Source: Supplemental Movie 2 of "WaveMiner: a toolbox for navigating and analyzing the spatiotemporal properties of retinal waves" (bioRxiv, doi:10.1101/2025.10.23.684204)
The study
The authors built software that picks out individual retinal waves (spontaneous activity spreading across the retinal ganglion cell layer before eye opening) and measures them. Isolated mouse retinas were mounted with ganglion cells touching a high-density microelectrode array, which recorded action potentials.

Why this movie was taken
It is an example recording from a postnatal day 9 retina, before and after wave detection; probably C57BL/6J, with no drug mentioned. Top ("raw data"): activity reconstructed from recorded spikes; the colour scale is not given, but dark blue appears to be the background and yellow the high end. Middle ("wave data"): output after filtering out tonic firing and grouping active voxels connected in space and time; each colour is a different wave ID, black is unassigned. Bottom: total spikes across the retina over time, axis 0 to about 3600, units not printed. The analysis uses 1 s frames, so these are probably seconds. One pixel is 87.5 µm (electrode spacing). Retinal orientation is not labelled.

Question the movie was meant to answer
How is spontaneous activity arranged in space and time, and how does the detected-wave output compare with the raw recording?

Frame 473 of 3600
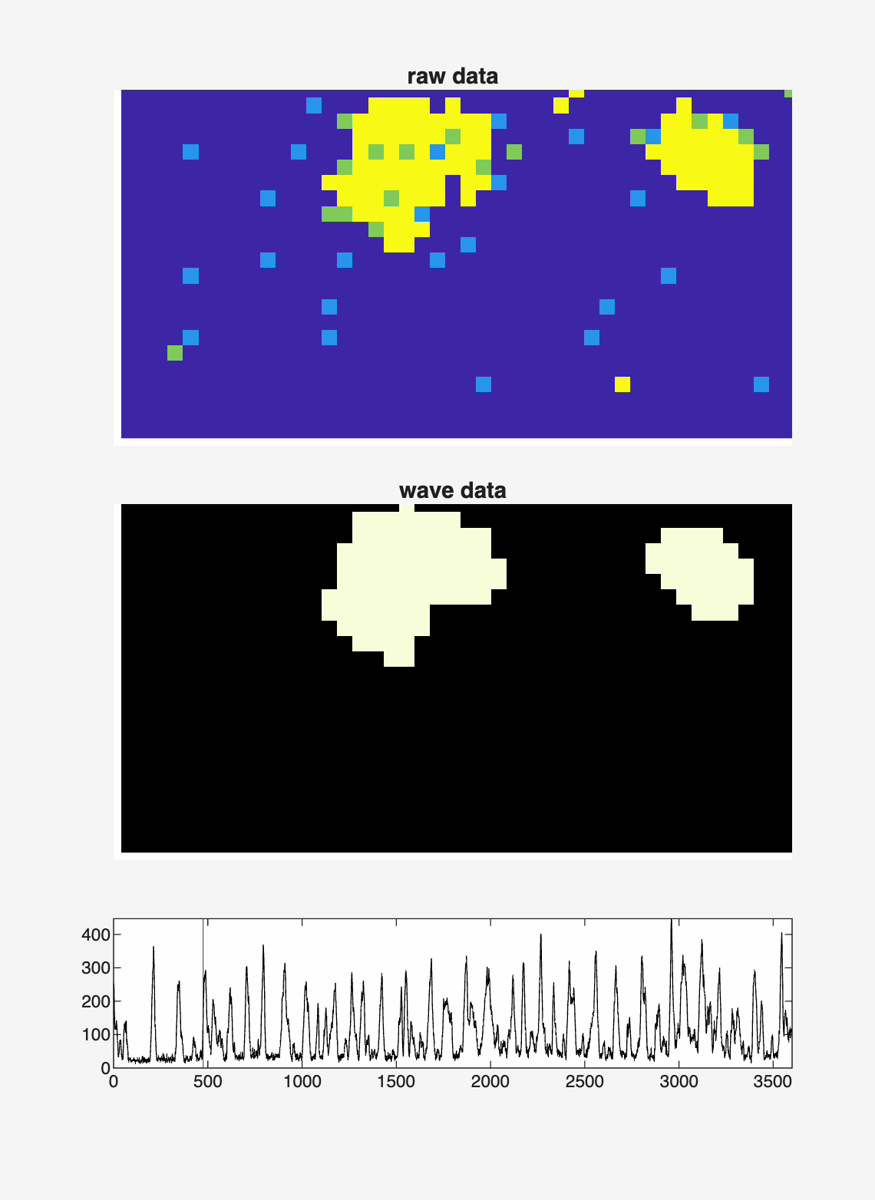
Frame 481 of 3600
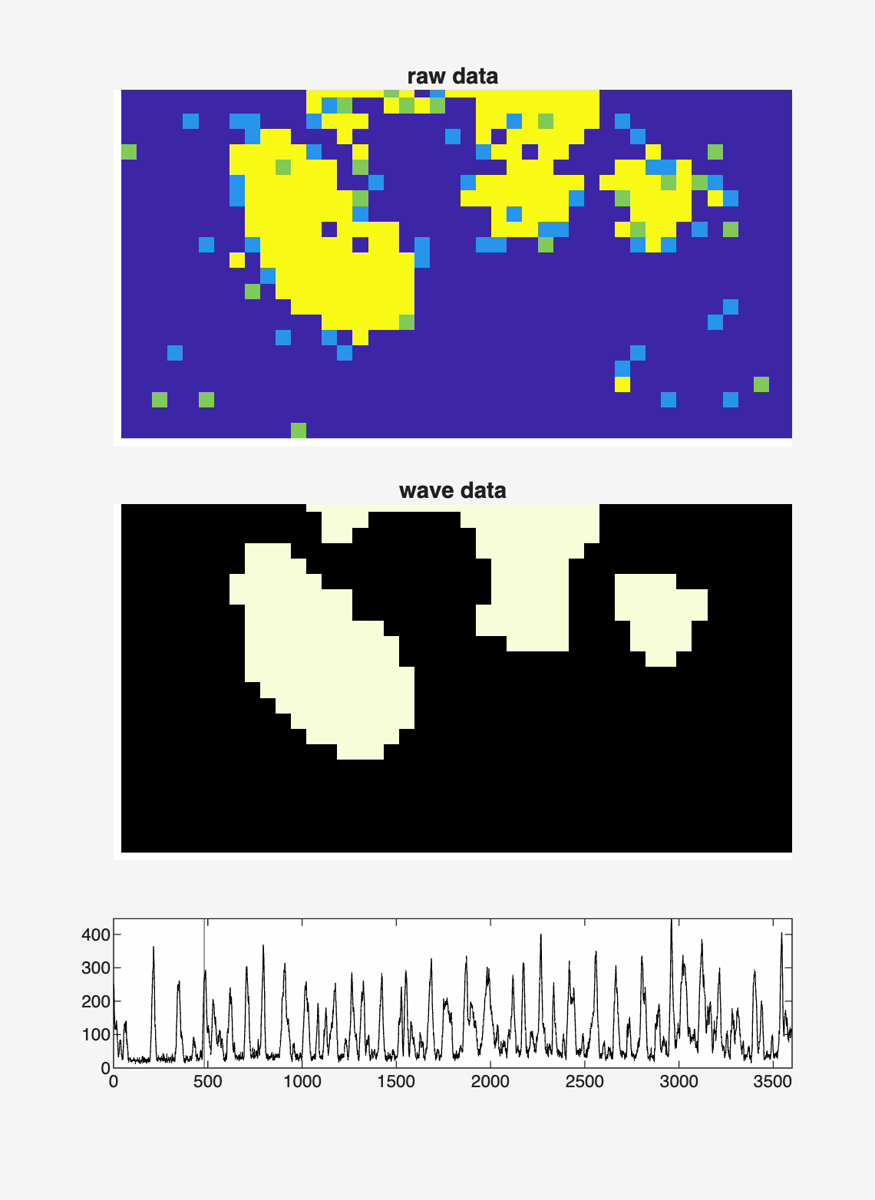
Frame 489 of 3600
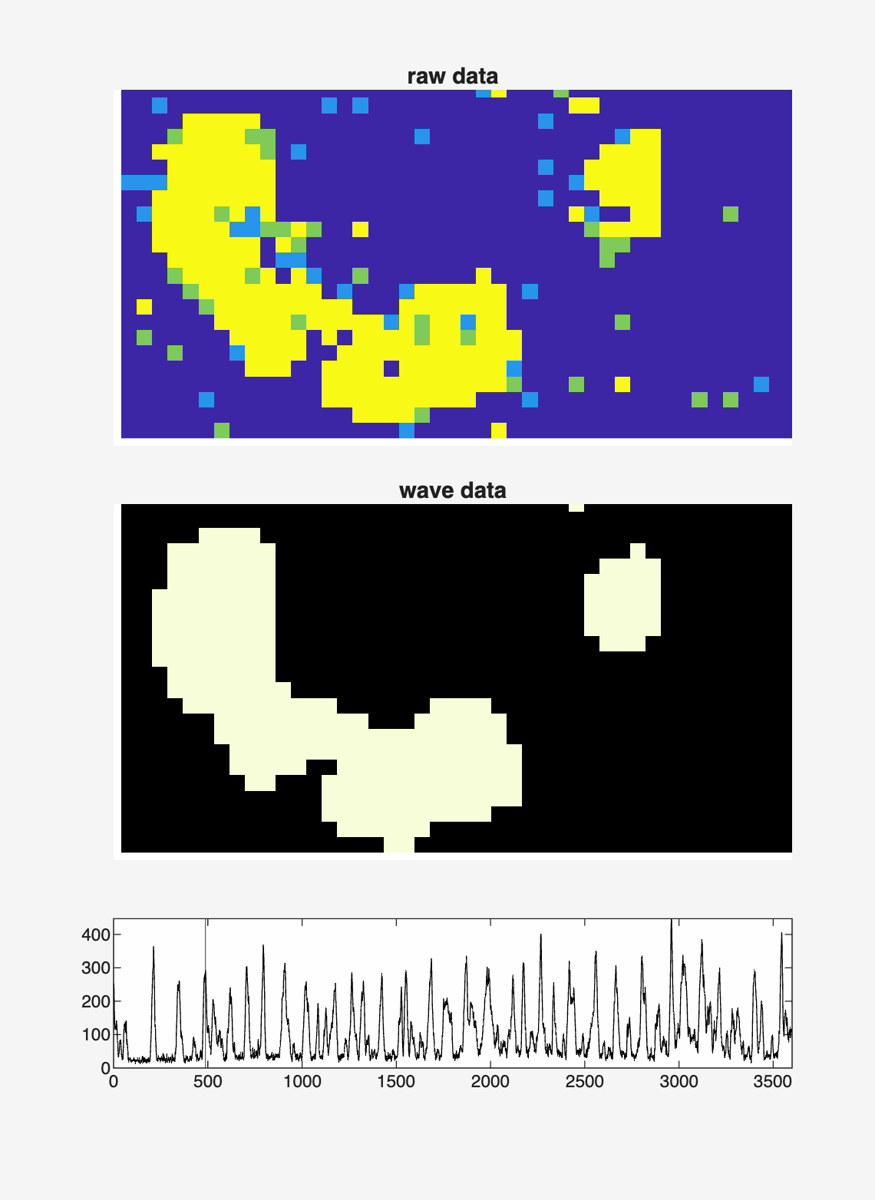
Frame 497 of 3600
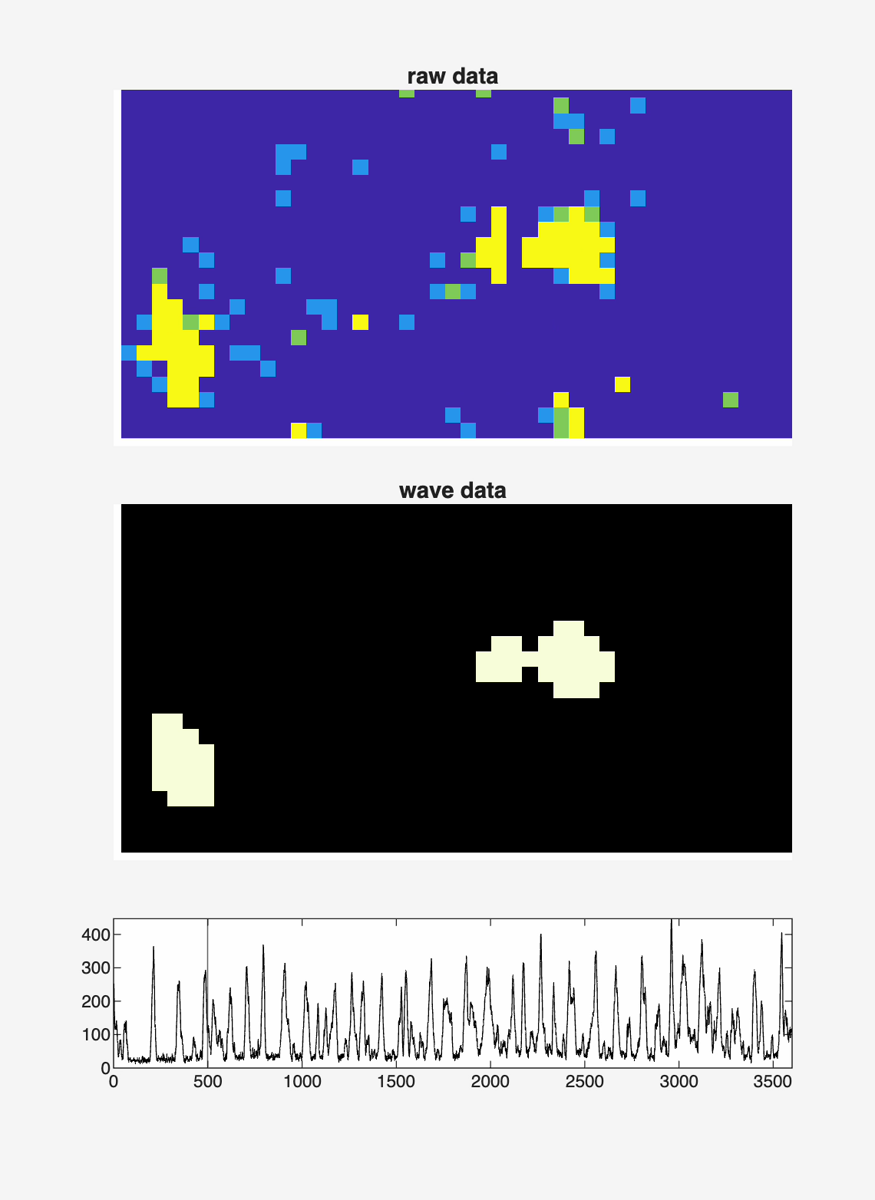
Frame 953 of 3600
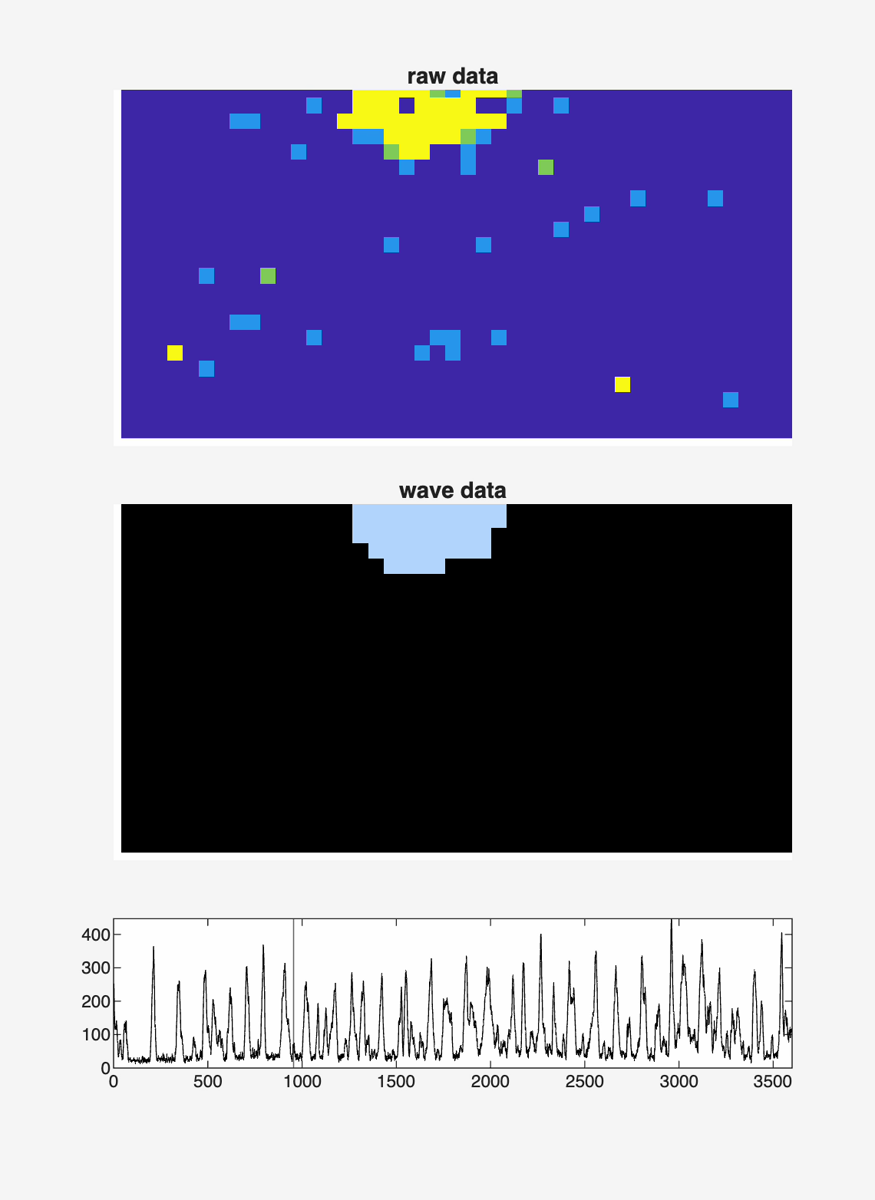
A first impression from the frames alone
One small zone may be a recurrent launch site. The ring at 206 is hollow around nearly the same place where the new compact wave sits at 514 and where the large patch at 3537 is centred, all within roughly 0.3 mm. The returning remnant at 3553 is centred there too, and the last wave at 3593 overlaps it. The earlier notes report higher participation nearby, but participation is not initiation. Wave starts are usually described as widely distributed across the retina, so a repeated origin would suggest locally higher excitability, faster recovery, damage or better recording. The origin at 206 is inferred from ring shape, and only a few bursts were sampled.

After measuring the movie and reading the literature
Many large retinal waves start in one region
In one hour from one young mouse retina, 15 of 31 large waves of spontaneous activity began in the same region about one millimetre across, a sharper form of a one-sided bias that the paper already plots for retinas of this age.

Retinal waves in isolated mouse tissue are often described as starting almost anywhere. The first reader saw five events around one place in a P9 retina and proposed a small recurrent launch site. The decisive tests, a rotated remount and other retinas of this age, cannot be run here, and some that could be run went against the claim.

Of the five examples, two are clear starts: the ring at 206, which grew from a solid patch six seconds earlier, and the compact wave at 514. The two-lobed patch at 3537 is probable. The patch at 3553 is a returning front, and the last wave began about 0.4 mm away.

I then located every new patch over the hour, at 6 s resolution. Among all 62 starts the zone does not stand out once every position is searched (p = 0.07-0.12). Among the 31 that grew beyond 1.5 mm2, 15 began within 0.5 mm of it, against 4-5.5 expected (search-corrected p = 0.003-0.005), and 13 remain without the reader's examples. Small events show no excess (4 of 31). The size split was chosen after seeing the data.

Most of the size effect belongs to a whole side. Starts divide evenly, 30 left and 32 right, but large waves divide 22 to 9. The paper's Fig 3G plots such a bias for high-impact waves at this age, temporal in 4 of 5 retinas, while Fig 2H shows little for all waves. The movie is unlabelled, so matching left to temporal is inference. Inside the left side, 19 of 26 starts still fall in the region, against 8.6 expected (search-corrected p = 0.009; large waves 15 of 20, p = 0.015). At 0.3 mm the search fails (p = 0.28 and 0.11), and so does the second half-hour alone (p = 0.69). The supported object is therefore a broad region, not a point, and its persistence is only partly shown.

Recording quality does not explain it: detection during waves is 0.91 there and elsewhere. Starts in the region become large no more often than others on the left (15 of 19 vs 5 of 7), so easier spread is not specific to it. Cause is untested.

A separate cluster below the optic nerve head makes mostly sparse, small events (13 starts); axonal spikes could contribute.

No other movie shows this retina. Zebrafish waves repeatedly start at one site in each retina, and hotspots are reported in younger mouse retina. What is left as new is the within-half concentration, in one retina for one hour.

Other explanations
1) Known temporal bias alone, with no zone inside it (about 30%). For: large waves 22 left/9 right while all starts are 30/32, matching Fig 3G, and the within-left scan fails at 0.3 mm. Against: within-left excess at 0.5 mm, 19 of 26 vs 8.6, scan p = 0.009.
2) Easier spread rather than more starts. Zone starts become large more often than all others (15 of 19 vs 16 of 43, p = 0.005; 13 of 30 without the peripapillary cluster, p = 0.019). But against the rest of the left side there is no difference (15 of 19 vs 5 of 7, p = 1.0). So better spread may be a property of the left side, and denser starting of the zone. Few events; not settled.
3) Better recording: unlikely (10%). P(raw>0 given wave) 0.910 in zone, 0.914 rest of left petal, 0.907 right petal; quiet firing 0.057 vs 0.050, included as a weight.
4) Centroid pull towards the petal centre: simulated and insufficient.
5) Re-entry counted as origin: true for 3553; excluded by the gap rule elsewhere (gap 10 px still 14 of 28, expected 5.0; no prior wave at all, 12 of 22 vs 4.5).
6) The peripapillary cluster is a different event type: 13 starts, median reach 25 px vs 454 px, yellow density 0.48 vs 0.86. Axonal spikes, detector fragments or local events; untested.
7) Damage: not testable.

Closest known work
Nearest: the source paper's Fig 3G (opened), size-selected temporal initiation bias at P9-P11. Left as new: only that the starts in one retina concentrate in a roughly 1 mm region inside that half.
PMC5025778 (opened by passages), zebrafish in vivo: waves in each retina start preferentially from the same site, 175 of 248 in temporal retina, attributed to NMDA receptors at bipolar terminals. Same: recurrent preferred site, glutamatergic waves. Different: species, in vivo.
PMC13609470 (opened by passages), mouse stage II: wave hotspots biased to the non-vascularised periphery, moving outward P3-P6. Different: earlier, peripheral and moving.
PMC4861735 (opened by passages): review; lateral networks initiate glutamatergic waves by amplifying coincident fluctuations.
PMC9988258 (abstract only): embryonic waves start at several locations.
PMC12633556 (listing only): version 1 of the source.

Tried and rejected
A pinpoint 0.3 mm launch site: fails the left-only scan (p = 0.28 all, 0.11 large) and the small-first-patch subset (2 of 27). Zone-specific ease of spread: no difference from the rest of the left side (15 of 19 vs 5 of 7). Persistence shown by the late half alone: passes at the fixed zone (7 of 18 vs 3.0, p = 0.011; left only 7 of 12, p = 0.03) but fails the left-only scan (p = 0.69). Peripapillary cluster rising late: 10 late, 3 early, p = 0.34. Raw activations did not discriminate the two sites (48 and 60). First grid was half a cell off and refitted; colour-based wave IDs gave 417 spurious IDs and were replaced by spatial components. Not runnable: rotated remount, full-rate starts, other retinas of this age.

